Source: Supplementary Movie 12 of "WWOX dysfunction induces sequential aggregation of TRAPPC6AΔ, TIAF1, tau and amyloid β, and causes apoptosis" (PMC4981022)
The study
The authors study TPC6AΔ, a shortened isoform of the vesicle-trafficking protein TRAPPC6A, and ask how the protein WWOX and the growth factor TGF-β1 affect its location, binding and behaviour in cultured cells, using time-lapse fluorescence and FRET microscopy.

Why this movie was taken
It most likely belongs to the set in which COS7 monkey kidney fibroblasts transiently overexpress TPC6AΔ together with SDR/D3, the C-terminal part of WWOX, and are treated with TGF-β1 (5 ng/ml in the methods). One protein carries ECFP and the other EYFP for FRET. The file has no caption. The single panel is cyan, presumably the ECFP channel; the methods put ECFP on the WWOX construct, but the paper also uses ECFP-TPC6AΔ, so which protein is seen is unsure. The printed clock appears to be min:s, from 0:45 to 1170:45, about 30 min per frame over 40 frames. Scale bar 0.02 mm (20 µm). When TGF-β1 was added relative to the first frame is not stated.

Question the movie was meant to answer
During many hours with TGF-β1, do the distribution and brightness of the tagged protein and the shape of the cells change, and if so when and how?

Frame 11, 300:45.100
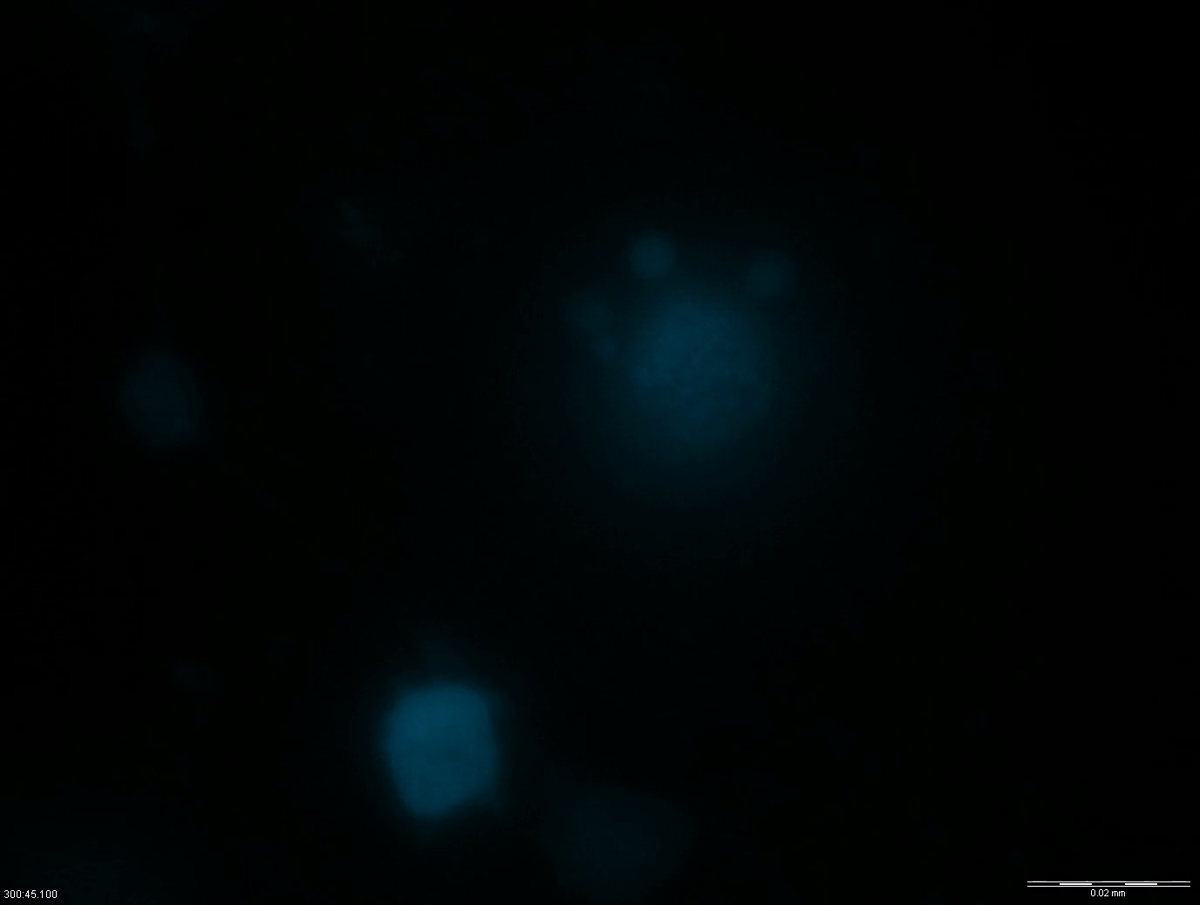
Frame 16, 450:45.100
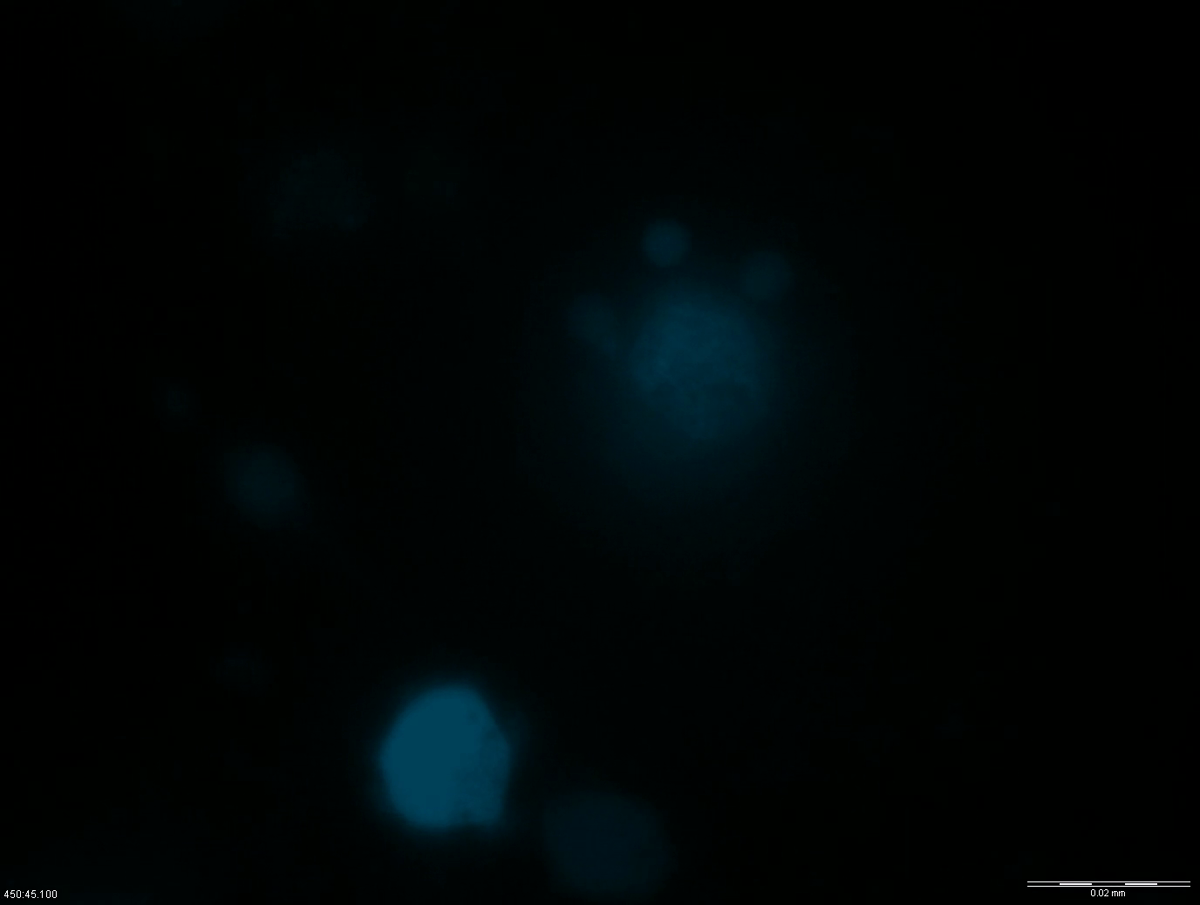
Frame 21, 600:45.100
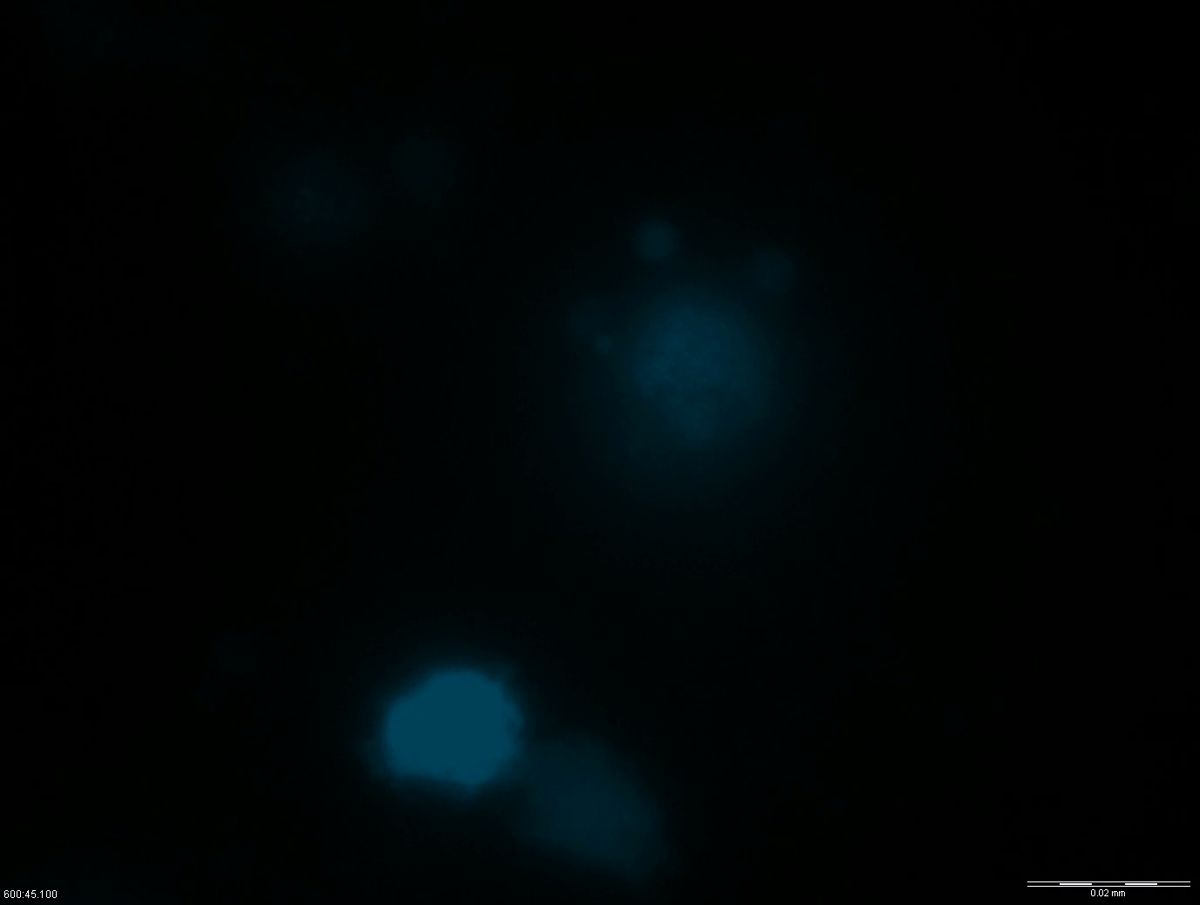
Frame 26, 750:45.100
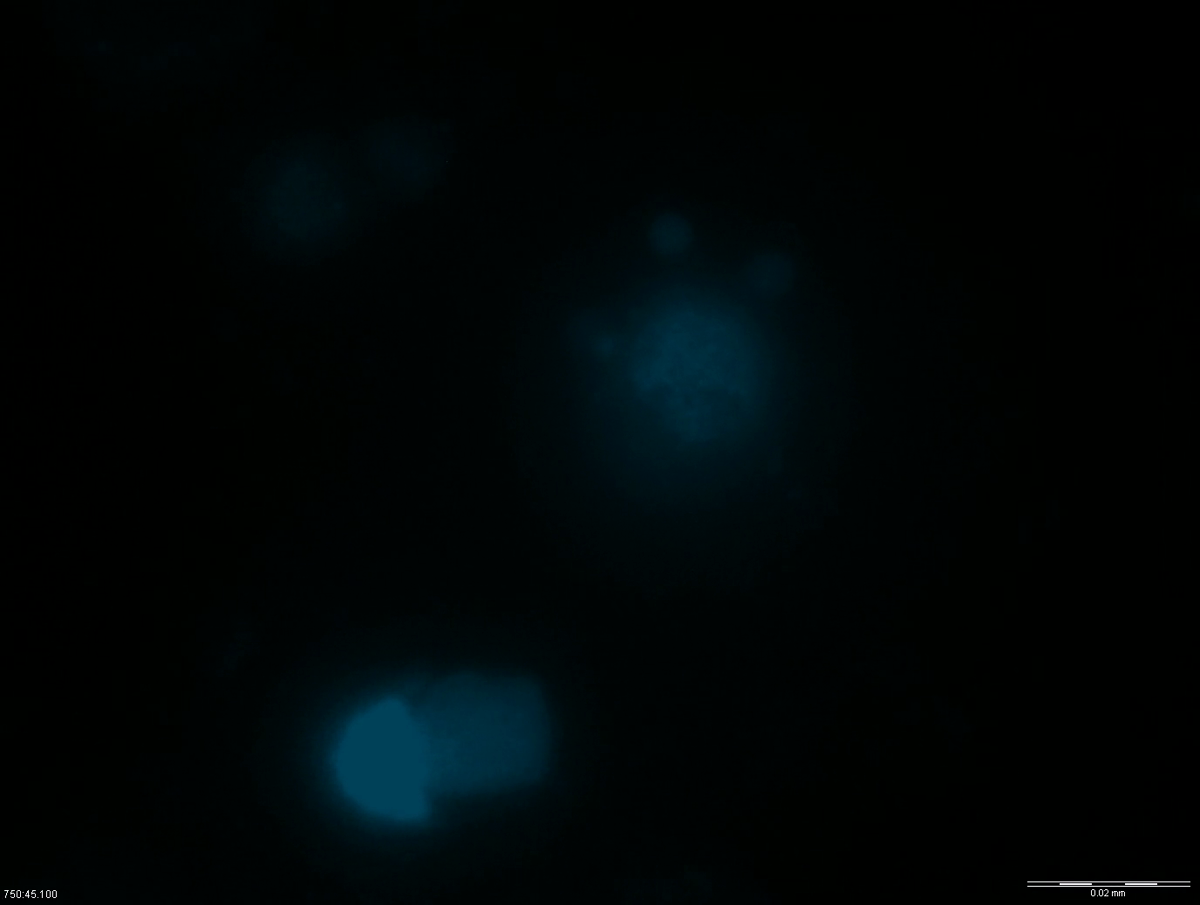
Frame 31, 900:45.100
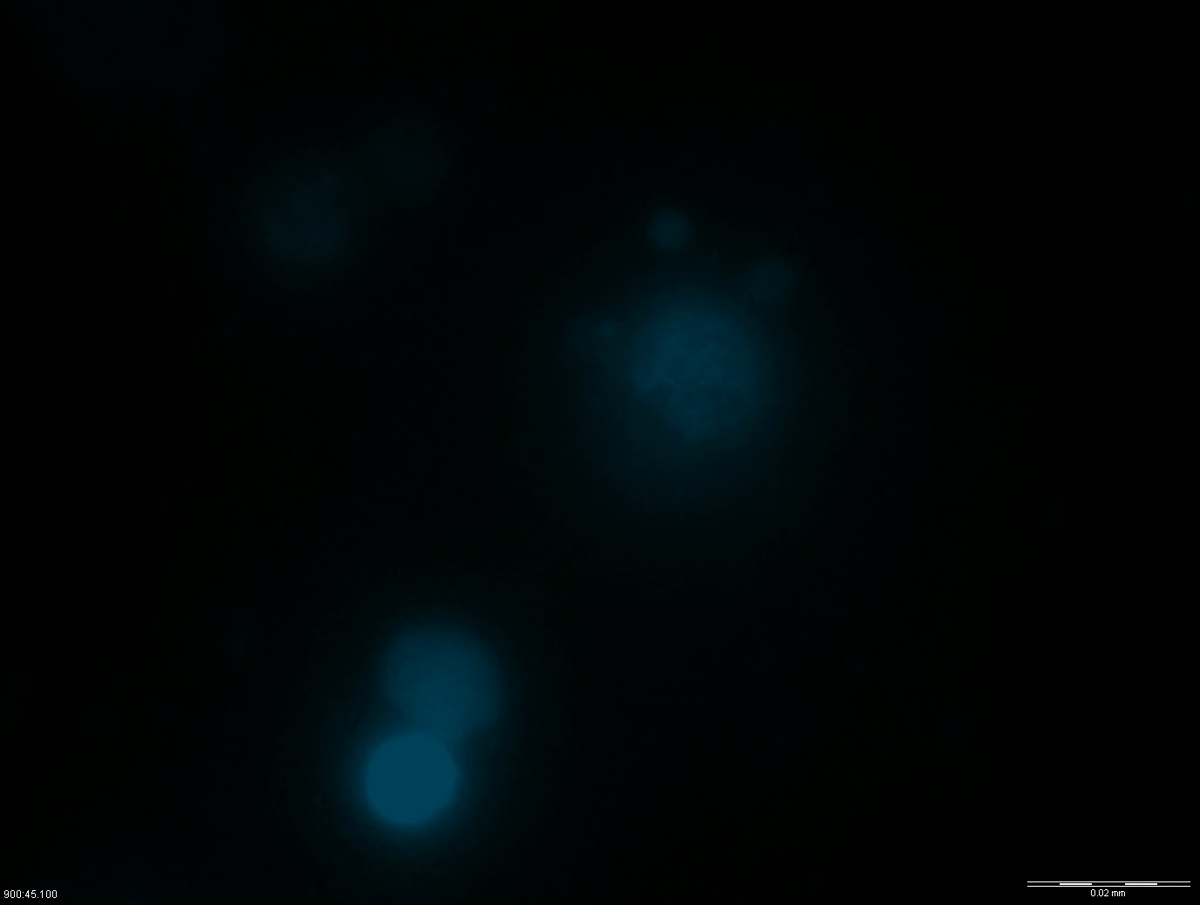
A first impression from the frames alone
A leak-resistant mottled pool of tagged protein lasts more than 14 hours after lysis. After the sudden drop by frame 11, the mottled core stays almost the same through frame 40, and the small round blebs remain in place with modest fading. A freely soluble protein should leave a permeable ghost quickly (established knowledge). The remaining protein is therefore probably bound, aggregated or sealed in compartments. TPC6AΔ aggregation is the obvious candidate, but the tagged protein in this channel is uncertain. Lack of fading also means bleaching per exposure is low.

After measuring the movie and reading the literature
Tagged protein stays in a burst cell
After one treated cell appears to burst and loses much of its glow, a mottled remnant carrying both tagged proteins stays almost unchanged for 14.5 hours, and two of its three smooth blebs keep most of their glow.

When a cell's membrane fails, soluble protein should leave within minutes, and what stays is bound, clumped or sealed. The first reader proposed that the dead cell here holds such a pool for over 14 hours. In one cell, that is seen. What holds it is untested: no tag-only corpse, membrane dye or extraction was available.

By 300 min the central cell has turned from a round refractile body into a flat granular ghost, and its fluorescence has fallen. Cyan is clipped before this, so the loss is read from the yellow partner, whose core drops from 105 to 48 over two intervals. From then to 1170 min the cyan core stays at 52-56 units and the yellow at 45-49. The mottle is a fixed structure: frames 12 and 40 correlate at 0.82 in yellow and 0.62 in cyan, against 0.16-0.32 for nulls. The cyan value alone is not decisive, because a comparison with pre-lysis frames reached 0.61. Colour ratios argue against autofluorescence or bleed-through as the whole signal, though a third of the cyan could be autofluorescence.

The blebs need a different explanation. They are smooth, with thin outlines. Two of three keep 78-85% of their signal; the third loses a third or more between frames 20 and 21 while the core is unchanged. The simplest reading is a sealed bag of soluble protein that burst. So I infer two pools: an insoluble one in the corpse, and sealed ones beside it.

The same pairing appears in one cell of Movie 11, killed by CCCP without the WWOX fragment. That is two of two scorable lysed cells, so in this small count it does not need TGF-β1 or SDR/D3. Movie 6 had no loss step and tests nothing.

Fig. 6b labels cyan as TPC6AΔ and green as SDR/D3. Aggregated TPC6AΔ is a candidate, but both proteins remain together and generic trapping is more likely. The paper shows the blebbed cell and plots FRETc to 6 h, without discussing retention. It reads the FRETc fall as dissociation; raw intensities fall in the same frames, so leakage may contribute, although the FRET/EYFP ratio falls too.

Inclusions surviving lysis while soluble protein leaves have been filmed before, in detergent. What is left as new is a long example during spontaneous death. Dense unidentified particles cover the dish from the second or third frame, so the cause of death is uncertain.

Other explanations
(a) Autofluorescence as the whole signal: about 0.05. Weak, shrunken cells at upper left reach ECFP 16-19 but EYFP only 4-5 (background 2); the core is ECFP 55-60, EYFP 46-53, another colour ratio. Against my reading: up to about a third of the core ECFP could be autofluorescence, and those cells are not proven untransfected.
(b) ECFP residue only EYFP bleed-through: about 0.05. In the lower dying cell at frame 36 ECFP/EYFP is 67/179 = 0.37, an upper limit for bleed; the core is about 1.15.
(c) The core is also sealed (intact nucleus or vesicles): about 0.15. No marker; not excluded.
(d) Blebs too are gel or aggregate: about 0.1. Smoothness and the sudden loss in 1 of 3 argue against; 2 of 3 stable blebs do not decide it.
(e) Generic trapping of any fluorescent protein in a coagulated corpse, tag alone included: about 0.45, a version of the leading explanation; untested.
(f) Frozen frames: rejected; neighbours move, blebs drift, inter-frame differences 0.3-0.8.
(g) Dense particles of unknown identity fill the dish by frame 2-3; they may bear on the cause of death.

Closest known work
Nearest: PMC4981889 (opened), FloIT. Fig. 2a images SOD1(G93A)-eGFP cells every 6 s in Triton X-100; soluble protein is leaving at 30 s while inclusions stay unchanged for at least 10 min. Same: soluble leaves, insoluble stays. Different: detergent, another protein, compact inclusions, minutes. Left as new: a longer example (14.5 h) during spontaneous death, with TPC6AΔ and SDR/D3, in one cell.
PMC6100089 (opened): GFP loss at the end of death put down to leakage through perforated membrane; apoptotic cells keep GFP. Population assay, no residue.
PMC4414138 (opened): same group; TPC6AΔ aggregates in cells and forms extracellular plaques, EYFP alone does not aggregate; passages read have nothing on retention after lysis.
PMC5386674 (opened): WWOX-related bubbling death in FRET movies; passages read say nothing of residue.
PMC4981022 (source, opened).
PMC4480731 (search abstract only): bubbling death in COS7.

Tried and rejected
ECFP drop: not measurable, clipped before lysis. Whole residue as autofluorescence or EYFP bleed: colour ratios disagree. Frozen frames: rejected. Linking post- to pre-lysis texture: r 0.44-0.61 at shifts near the search limit and no null of its own, not used, but it weakens the ECFP correlation. Movie 6 as a non-aggregating control: no clear loss step. Left bleb after frame 21: tracker jumped, values discarded; a fixed-position reading shows a smaller first fall (EYFP 16.9 to 14.1, then 11.3) and further decline. Lower dying cell: bright foci but moving and out of focus. FRET in the ghost: bleed-through coefficients could not be fixed from 8-bit movies. Searches for polyglutamine inclusions outliving neurons and for GFP loss on rupture gave nothing closer.

